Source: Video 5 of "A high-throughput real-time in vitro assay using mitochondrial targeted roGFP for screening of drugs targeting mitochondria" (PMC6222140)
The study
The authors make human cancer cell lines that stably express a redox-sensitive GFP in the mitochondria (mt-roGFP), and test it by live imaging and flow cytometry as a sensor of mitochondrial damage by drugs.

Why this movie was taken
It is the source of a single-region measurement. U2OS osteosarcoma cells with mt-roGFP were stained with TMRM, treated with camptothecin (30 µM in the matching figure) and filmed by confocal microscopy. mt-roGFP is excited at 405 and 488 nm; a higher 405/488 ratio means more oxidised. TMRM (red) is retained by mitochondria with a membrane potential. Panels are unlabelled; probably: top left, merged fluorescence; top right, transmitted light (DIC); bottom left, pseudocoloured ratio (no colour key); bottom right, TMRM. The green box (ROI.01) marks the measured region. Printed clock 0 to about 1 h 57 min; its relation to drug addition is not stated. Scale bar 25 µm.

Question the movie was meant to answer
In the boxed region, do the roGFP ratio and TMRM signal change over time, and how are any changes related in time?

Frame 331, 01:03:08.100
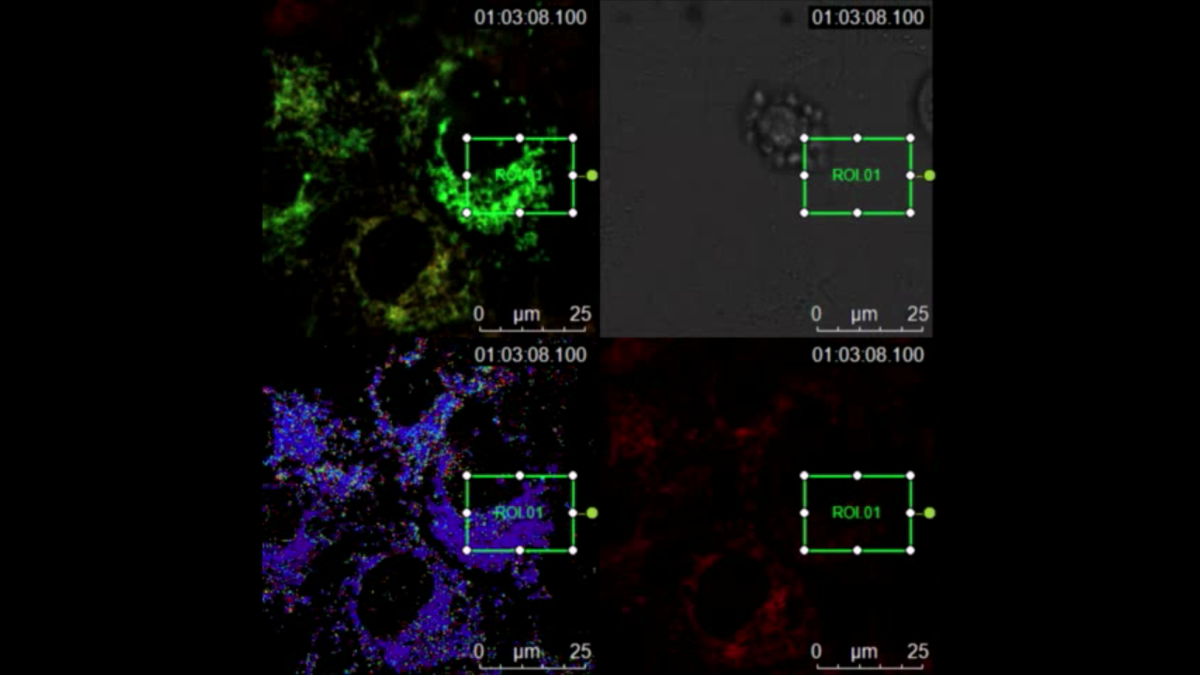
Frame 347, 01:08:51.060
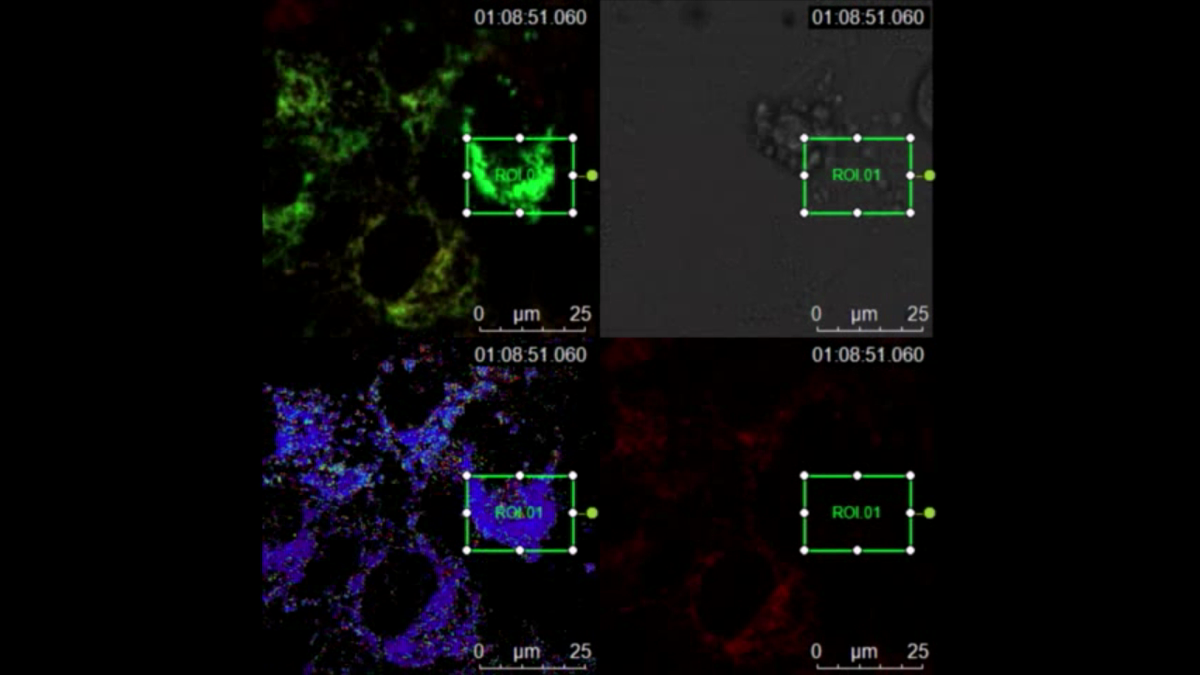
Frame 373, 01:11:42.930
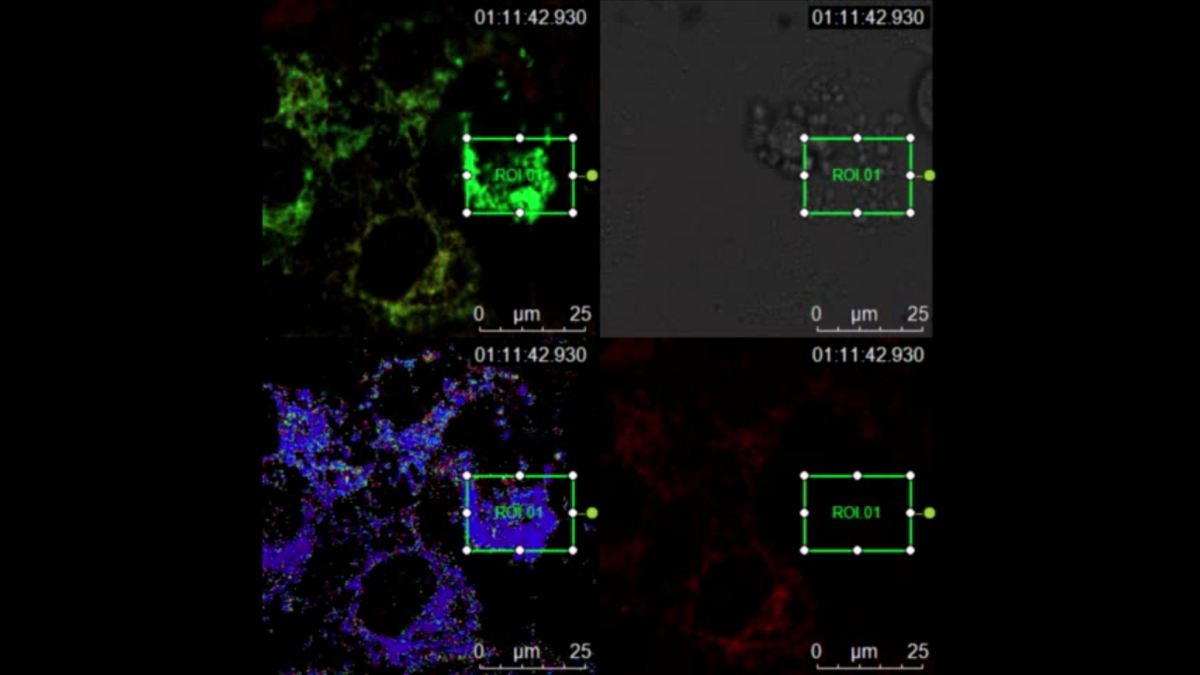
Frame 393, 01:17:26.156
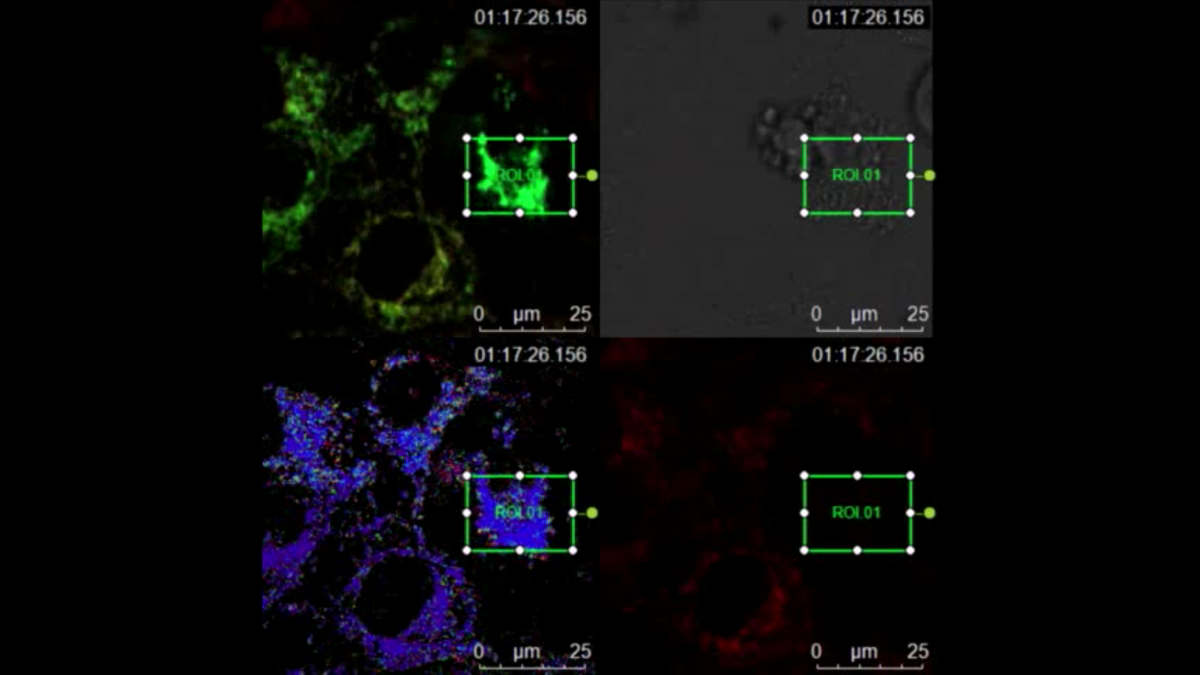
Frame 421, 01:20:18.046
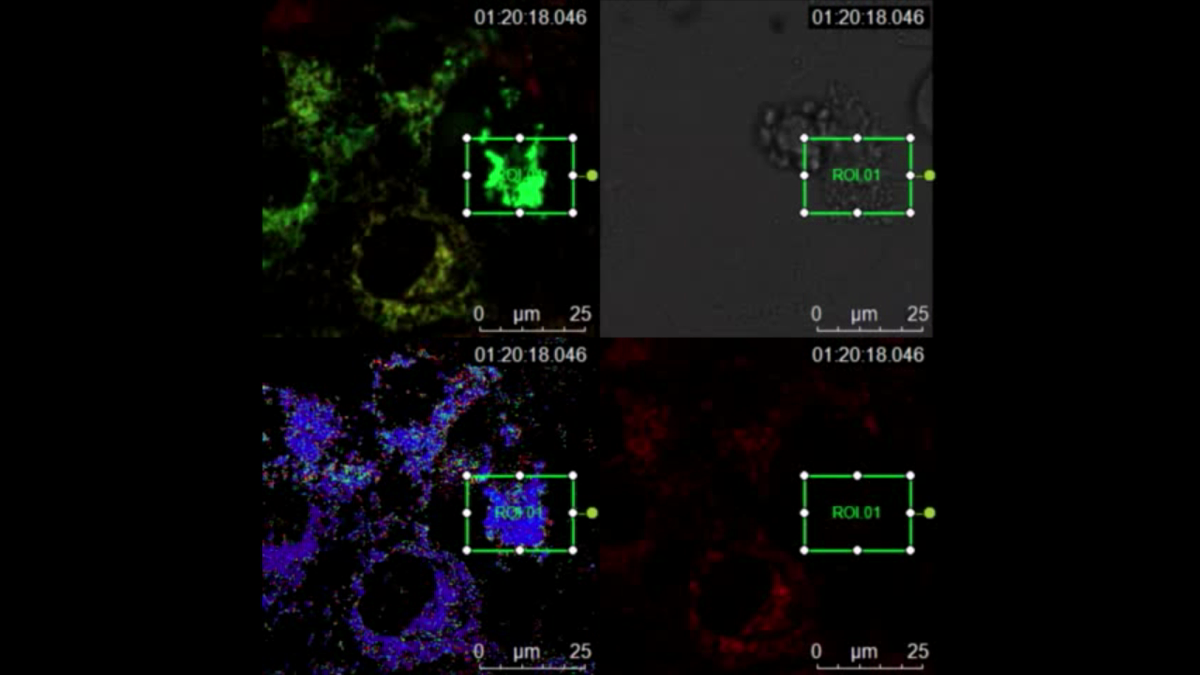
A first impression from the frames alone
Potential is lost within minutes, but oxidation is stepwise and mostly delayed by tens of minutes. Frames: TMRM falls at 63 and 66 min with no ratio change and is near background at 69, when the first small ratio shift appears. The ratio then deepens to 77, pauses near 80, steps at 83-86, creeps to about 103 and rises again to 117. Inference: depolarisation is not immediately followed by collapse of the glutathione system. The steps suggest successive failures, for example loss of proton-driven NADPH supply through nicotinamide nucleotide transhydrogenase, then exhaustion of other NADPH sources or loss of glutathione. One cell cannot establish the steps as a rule.

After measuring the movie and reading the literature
Dying cell: voltage lost first, oxidation builds later
In the one dying cancer cell measured, the mitochondria lost their electrical potential within about six to nine minutes, and their interior became oxidised just afterwards, building over the next fifty minutes, as the paper itself already plots.

A cancer cell poisoned with camptothecin is followed as it dies. Two things are watched: whether its mitochondria hold an electrical potential (TMRM dye) and how oxidised their interior is (roGFP ratio). The first reader said that potential goes within minutes, while oxidation climbs in steps and mostly tens of minutes later, perhaps because reducing supplies fail one after another.

The test most needed, aligning many dying cells to their own TMRM fall, could not be done: the attempt in the wide-field camptothecin movie failed, with scattered and mostly negative lags in a measure that barely changes. What follows is one of one cell.

The order holds in that cell. TMRM sits at 16.3 ± 1.1, then reads 10.0 at 63 min, 4.9 at 66 and 3.0 at 69, while a neighbour keeps its dye. The ratio is unchanged at 63 min, marginal at 66 and shifted at 69. Blue/green intensity in the merged panel agrees. Oxidation thus starts within one or two samples. What takes tens of minutes is its size: in the authors' trace half the rise is reached about 23-25 min after half the TMRM has gone (read by eye).

The steps do not stand as described. Pure step models fit worse than a two-slope ramp. The jump at 83 min coincides with halving of the bright area and is absent in blue/green. Clipped green pixels grow from about 5% to 46%, and the late colour lies in the brightest pixels, though unclipped pixels rise too. Fig. 4E has no pause at 80 or step at 83, but it flattens near 72 and 90 min before accelerating. A single straight ramp is also rejected, so the pace is uneven; a fixed box around a contracting cell could cause this. Against my reading, dim upper cells drift in hue by a similar amount to the first shift without dying.

That depolarisation does not at once exhaust the matrix's reducing power is supported at field level in the CCCP and valinomycin movies, where TMRM goes first and the ratio follows. The sequence of transhydrogenase, other NADPH sources and glutathione is untested.

None of the main finding is new. The paper plots this box in Fig. 4E and states that potential loss is early and redox change follows. The images of Supplementary Figs 6-8 were not opened. Searches gave background on the transhydrogenase and single-cell TMRM work on apoptosis, but no paper on these steps.

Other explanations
1. Discrete biochemical failures (transhydrogenase, then other NADPH sources, then glutathione): about 0.07. FOR: flattenings near 72 and 90 min and late acceleration in the raw trace; a single ramp is rejected. AGAINST: pure step models lose; the 83 min step coincides with area halving and is absent in blue/green. No NADPH, transhydrogenase or glutathione measurement exists here, so the mechanism is untested.
2. Whole ratio rise is clipping and condensation: about 0.08. FOR: saturation reaches 46%, and bright pixels carry the late colour. AGAINST: unsaturated pixels shift too, and nearly equally at 69-77 min. Raw detector clipping is unknown.
3. Oxidation precedes depolarisation, as the abstract says for permeabilisation: about 0.06. FOR: slight upward drift before the fall in Fig. 4E; some bends fitted at 63 min. AGAINST: hue at 57-63 min within 1.3 SD of baseline.
4. TMRM loss from focus drift or bleaching: below 0.04. AGAINST: neighbour holds its TMRM and the cell's green does not fall.
5. Caspase damage or cytochrome c loss, not depolarisation itself, drives the oxidation: cannot be separated here; compatible with the best explanation.

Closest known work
Nearest: PMC6222140 (source paper; opened: opening section, keyword passages, Figs 2 and 4). Same cell, same order, plotted and stated. What is left as new: only the remark that the rise is gradual and uneven with half-rise about 23-25 min after the TMRM fall, which can be read off its Fig. 4E.
PMC5520905 (passages opened): single HeLa cells with TMRM; depolarisation coincides with cytochrome c release while oxygen use continues; it measures oxygen, not matrix redox. It cites single-cell TMRM work (Dussmann 2003) and a 2003 J Cell Biol paper on mitochondrial function and ROS in apoptosis (PMC2172744), neither opened.
PMC5742237 (abstract only): transhydrogenase uses the proton gradient to make NADPH; background only.
PMC11659435 (abstract only): NADP redox sensors that could test the cause.

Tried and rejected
Step, ramp and mixed models on hue and blue/green: pure steps rejected, a single ramp rejected too, and no consistent step time found.
Block-wise lag analysis in mmc3: 60 blocks, median lag -3.5 samples (IQR -10 to +4.25), 58% negative, that is, nominally against the order. Blue/green barely changes in that movie (about 0.45-0.55), so I treat the measure as failed, not as evidence. The population average has TMRM at half by about 8 h and ratio colour changing at about 9.5-11 h.
Whole-field hue in mmc8/9: coloured pixels fall from about 17,000-21,000 to a few thousand as colours desaturate, so late values are biased; only the order is used. Clock stamps there were partly legible; an attempt to read more failed.
First scripts failed on memory or syntax.

